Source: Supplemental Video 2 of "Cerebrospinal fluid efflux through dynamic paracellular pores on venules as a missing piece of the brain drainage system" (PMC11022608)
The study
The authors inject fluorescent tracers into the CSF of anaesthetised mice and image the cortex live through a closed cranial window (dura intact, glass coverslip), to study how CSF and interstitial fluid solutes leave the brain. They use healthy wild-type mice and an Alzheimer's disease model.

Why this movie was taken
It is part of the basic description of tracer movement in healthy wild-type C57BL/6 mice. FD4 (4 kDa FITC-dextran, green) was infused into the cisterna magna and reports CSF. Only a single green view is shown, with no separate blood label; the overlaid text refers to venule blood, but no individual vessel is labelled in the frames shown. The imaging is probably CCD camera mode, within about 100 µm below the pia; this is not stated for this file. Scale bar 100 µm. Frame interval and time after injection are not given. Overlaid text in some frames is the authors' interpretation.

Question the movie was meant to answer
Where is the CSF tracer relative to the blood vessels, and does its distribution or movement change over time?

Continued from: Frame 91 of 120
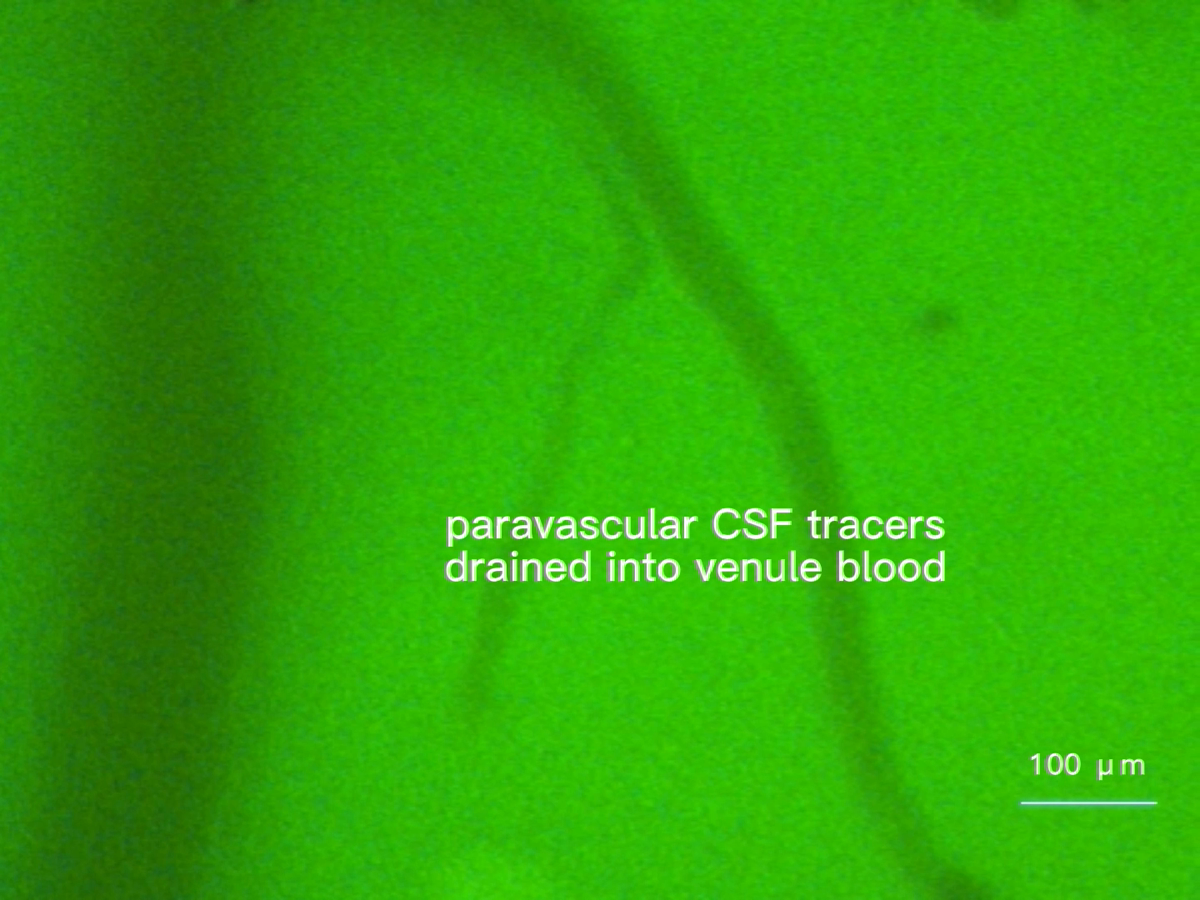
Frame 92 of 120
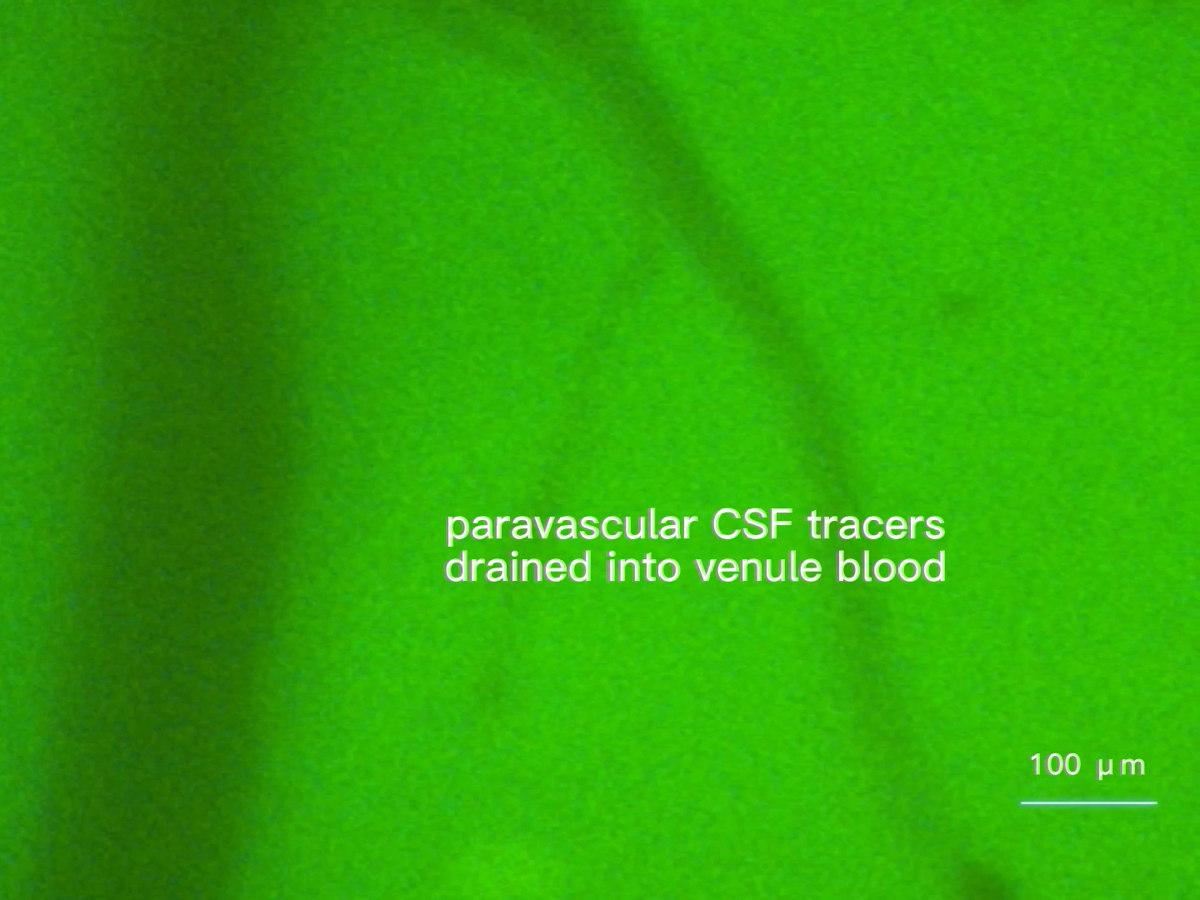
The cortex has moved under the objective, so the latest fading of the fine branch probably owes more to tissue displacement than to blood exchange. The trunk, the branch's far end and the isolated spot all shift the same way, by roughly 11–19 µm. The spot pales and the lower tributary loses about half its contrast, while the trunk and upper tributary lose little, which suggests tilt as well as a change in depth. Breathing, pulsation or a small movement of the animal could do this, as could a cut in the footage.

The outflow band beside the tributary is lost near the fork, the lighter strip merges with surrounding FD4, and only a faint thread of the branch remains. Red-cell-poor or FD4-bearing plasma may contribute, but such a thin vessel would lose contrast first when defocused. In the earlier branch changes the tributary kept its contrast, so they are less well explained by this kind of movement.

FD4 stays high and even outside the vessels, and none is seen crossing a wall.

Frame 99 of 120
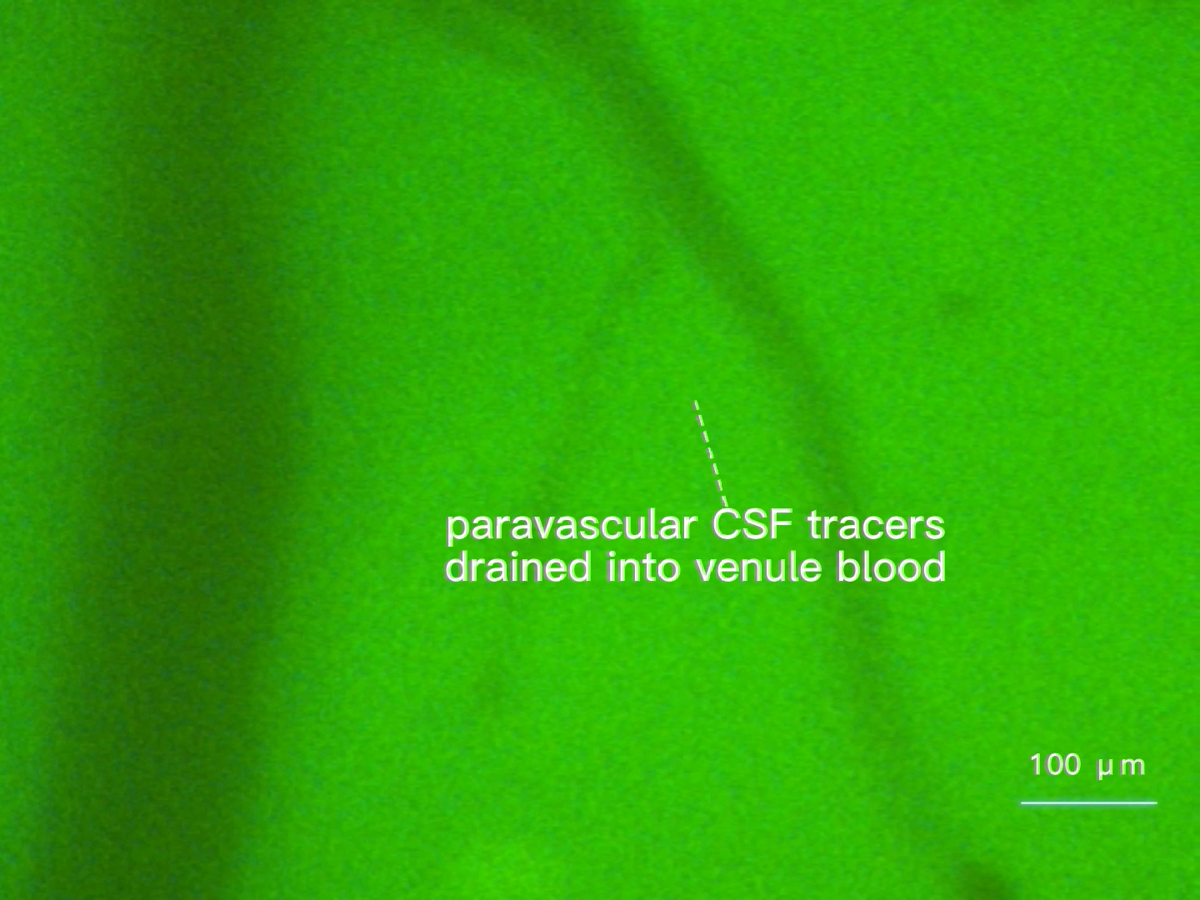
The cortex stays in its displaced position, and neither the vessels nor FD4 visibly changes, because the displaced image is held while the authors' pointer lengthens. The fine branch is still a faint thread ending at the fork, the outflow band and lighter strip are still indistinct beside the paler tributary, and FD4 remains evenly high between the vessels with no local loss. The hold means that this interval cannot tell a lasting movement or refocus from one moment of a breathing or pulsation cycle.

The pointer is extending through FD4-filled tissue toward a fork where no separate stream can now be resolved. With the neighbouring tributary also out of focus, a blurred boundary explains this without FD4 having mixed into the venule's plasma, although mixing is not excluded. No FD4 is seen crossing the wall.

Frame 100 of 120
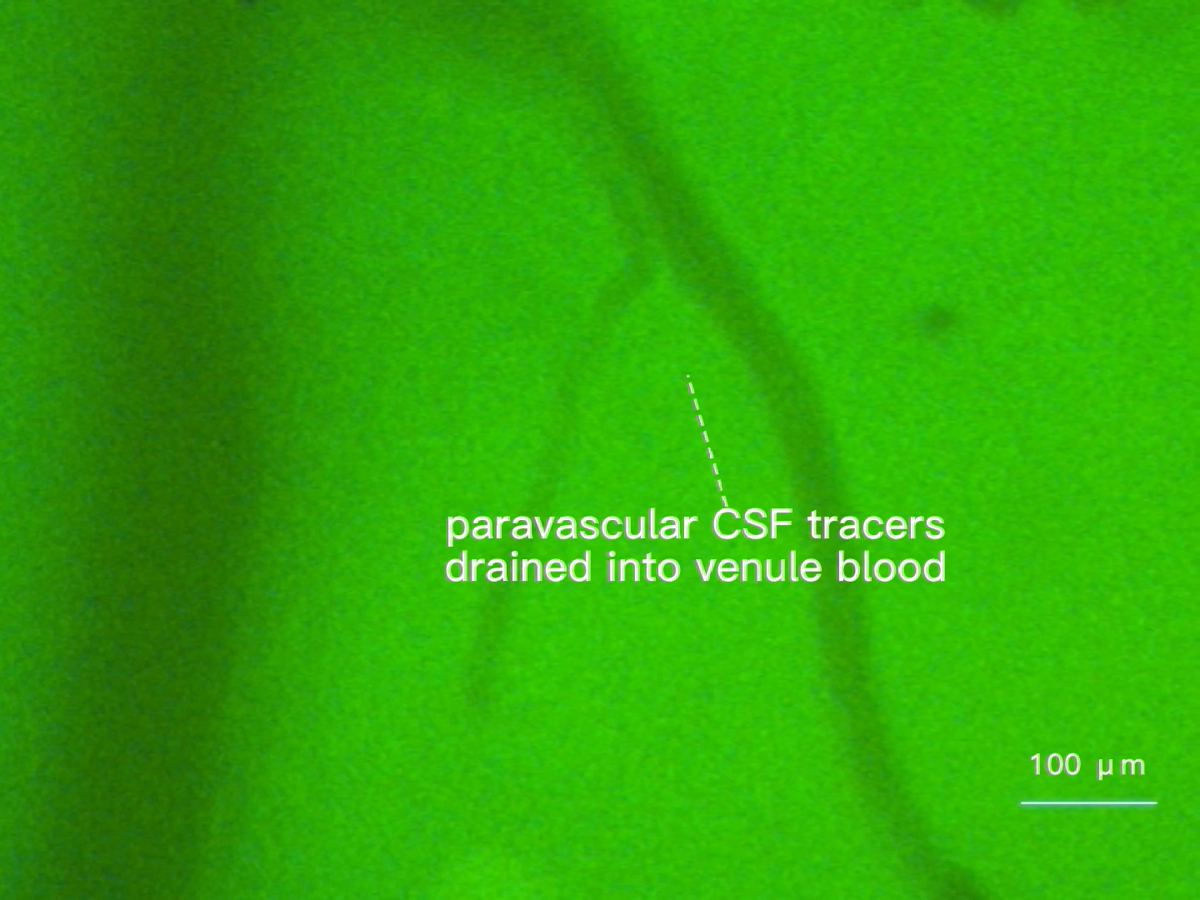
The cortex has moved back toward its earlier position and depth in the next image, bringing the fine branch back into view. The trunk, the branch's far end and the isolated spot shift back by roughly 10–17 µm, and the spot and lower tributary regain their contrast. The branch can again be traced from the fork to its far end, dark at the fork but still pale through its middle, so it probably holds some red cells along its length. The band beside the tributary and the lighter strip also return.

Because these details return with focus, their recent loss was probably mostly optical, and FD4 mixing into the venule's plasma is not needed to explain it. The displacement was caught in a single image and then reversed, so breathing, pulsation or a brief body movement fits better than a lasting shift, although an edit remains possible. Some red-cell refilling may contribute.

The strip's return along the same path fits a persistent layer between streams or an extravascular gap. FD4 stays high and even outside, and none is seen crossing a wall.

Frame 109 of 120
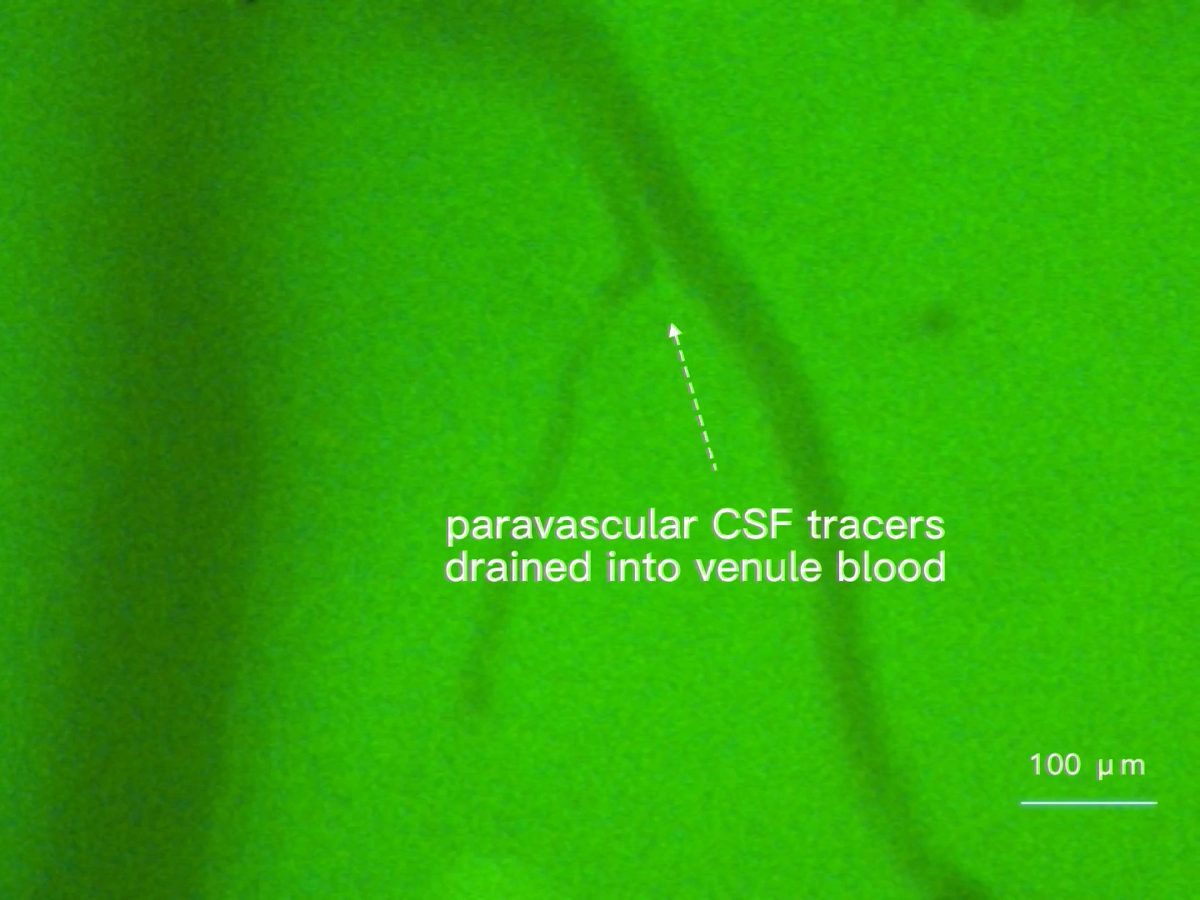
Red cells have probably filled the fine branch more fully, but only in the last frame, which is a new image; until then one image was held while the authors' pointer finished drawing. The branch's middle is now darker and sharper, slightly uneven in width. The band beside the tributary darkens with it, making the lighter strip between them clearer. This again fits one connected blood path, although flow direction is still unresolved.

The tributary and the isolated spot keep about the same contrast as the branch darkens, which argues against a general gain in focus. Slight tissue displacement or tilt could still contribute.

The strip stands out because its borders have darkened, with no brightening of its own. Its greater visibility is therefore not evidence that more FD4 entered the venule. Extravascular FD4 remains even, with none seen crossing a wall.

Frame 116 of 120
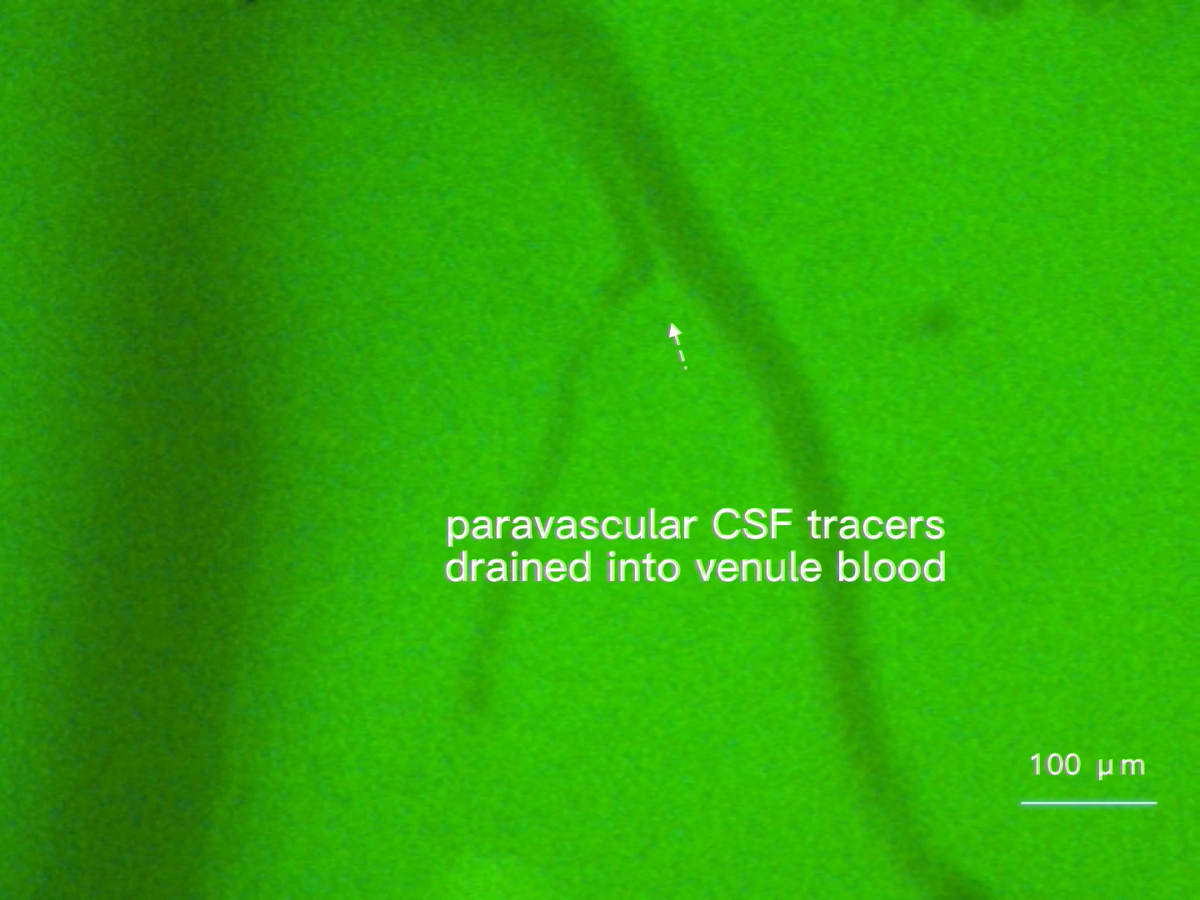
The fine branch keeps the fuller red-cell filling it had just reached, and neither blood nor FD4 visibly changes over this interval. The branch stays traceable from the fork to its far end, and the outflow band still runs beside the tributary with the lighter strip between them. One image is held while the authors' arrow withdraws, so the steadiness shows neither stable flow nor stalled blood.

Extravascular FD4 remains high and even up to the fork. Across the movie so far its signal has fallen by only about 1%, at the fork and in distant tissue alike, which could be slight bleaching or slow clearance but not local loss. That fits a large CSF and interstitial pool compared with any local exit, but also simple retention outside the vessels. In other work, tight junctions in healthy cortical venules strongly restrict dextrans of this size, so direct entry would need a leak or another route across the wall. None is seen here, and a separate plasma label would be needed to tell whether the strip lies inside the venule.

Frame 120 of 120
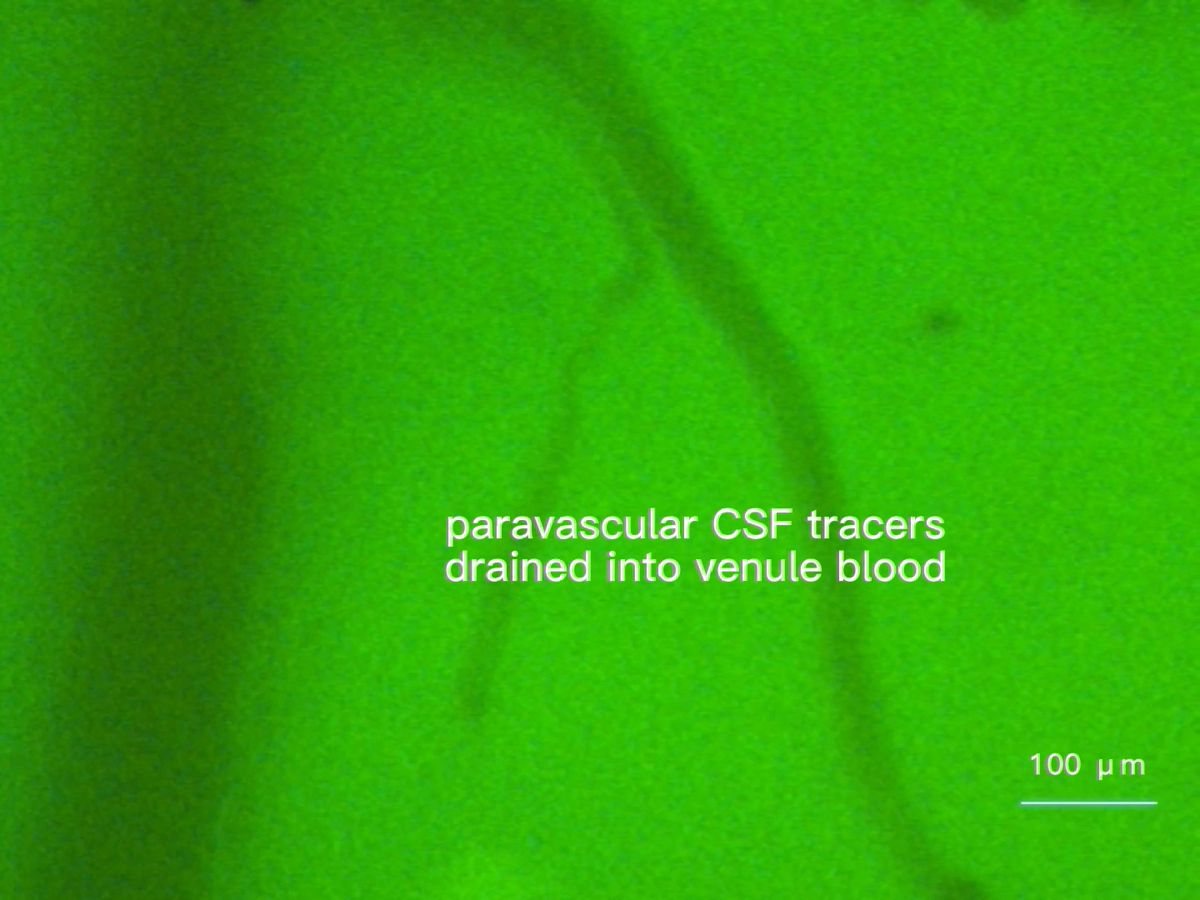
The fine branch has probably lost a little of its red-cell filling again. Its upper half becomes a paler, thinner thread that stays traceable to the fork, its far end remains dark, and the band beside the tributary pales slightly, so the lighter strip between them is less distinct. The isolated spot sharpens as the branch fades, which argues against uniform defocus, but the tributary also shifts slightly, so tilt or a small depth change could contribute.

FD4 ends as it began, high and even outside the vessels, with darker blood columns and no lasting gradient or local loss. What varied was the contrast of the thinnest blood path, repeatedly and reversibly, through red-cell content, tissue motion or both. That is compatible with the authors' drainage into venule blood, but does not demonstrate it: no FD4 was seen crossing a wall, and flow direction stayed unresolved.

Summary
CSF surrounds pial vessels and exchanges solutes with cortical interstitial fluid, while tight endothelium normally limits dextran entry into blood. The file shows only 15 different images, each held for about eight frames, so vessels can change only at frames 9, 17, 25, 34, 42, 50, 59, 67, 75, 84, 92, 100, 109 and 117. No image is repeated. Real intervals are unknown.

FD4 already filled the extravascular space at frame 1 and stayed high and even to frame 120, dimming by only 1–2% everywhere alike. The trunk and tributary remained darker, from low FD4, haemoglobin absorption or both. A pale strip at the fork, present from frame 1, lay between the tributary and a narrow band continuing from the fine branch.

Band and upper branch faded at frame 17 and returned at 25. They weakened again at 42, the band almost merging at 50, and both were dark at 59. Contrast then varied from 67 to 84. Varying red-cell content probably contributed, since the tributary kept its contrast. At 92 the cortex shifted by roughly 11–19 µm and the thinner vessels blurred; most of this reversed at 100. The branch darkened at 109 and paled slightly at 117.

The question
The movie answers this partly. FD4 is abundant outside the vessels, whose columns stay darker, from frame 1 to 120. Its extravascular distribution shows no front or local loss, even at the fork. Among the connected vessels, only contrast in the fine branch and its outflow varies clearly (frames 17, 25, 42, 59, 67, 109), with motion dominating at 92–100.

The authors propose that paravascular FD4 drains into venule blood. The pale strip (frames 34, 66, 116) is compatible with that, but could equally be cell-poor plasma or an extravascular gap. It is never brighter than the surrounding tissue, and it stands out more at 109 because its borders darken. No FD4 is seen crossing a wall, and flow direction and vessel type are unresolved, so drainage is not demonstrated.

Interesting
1. The fine branch repeatedly loses and regains contrast (17–25, 42–59), and the outflow band tends to follow the part of the branch nearest the fork. This could be intermittent red-cell flow in a small vessel; in another of this paper's movies (Supplemental Video 3), a similar fine branch breaks into separate dark clumps with gaps between them. Confidence is moderate, given motion and so few images. Fast line scans with labelled red cells and plasma, in unedited timed recordings, would test it.

2. The pale strip recurs at the same place and fades away from the fork. It could be a plasma layer between merging streams, with or without FD4, which would imply flow toward the trunk, or a gap between converging vessels. Confidence that it recurs is high; in its identity, low. A far-red plasma dye, a wall label and two-photon sections would locate it, and FD4 assays of venous blood would test entry.

3. The cortex shifts laterally, probably with tilt or a change in depth, in the single image at 92 and largely returns at 100. Breathing, pulsation or body movement could do this and might also move perivascular fluid. Confidence in displacement is high; in its cause and effect on fluid, low. Respiration and ECG recordings with volumetric particle tracking would test this.

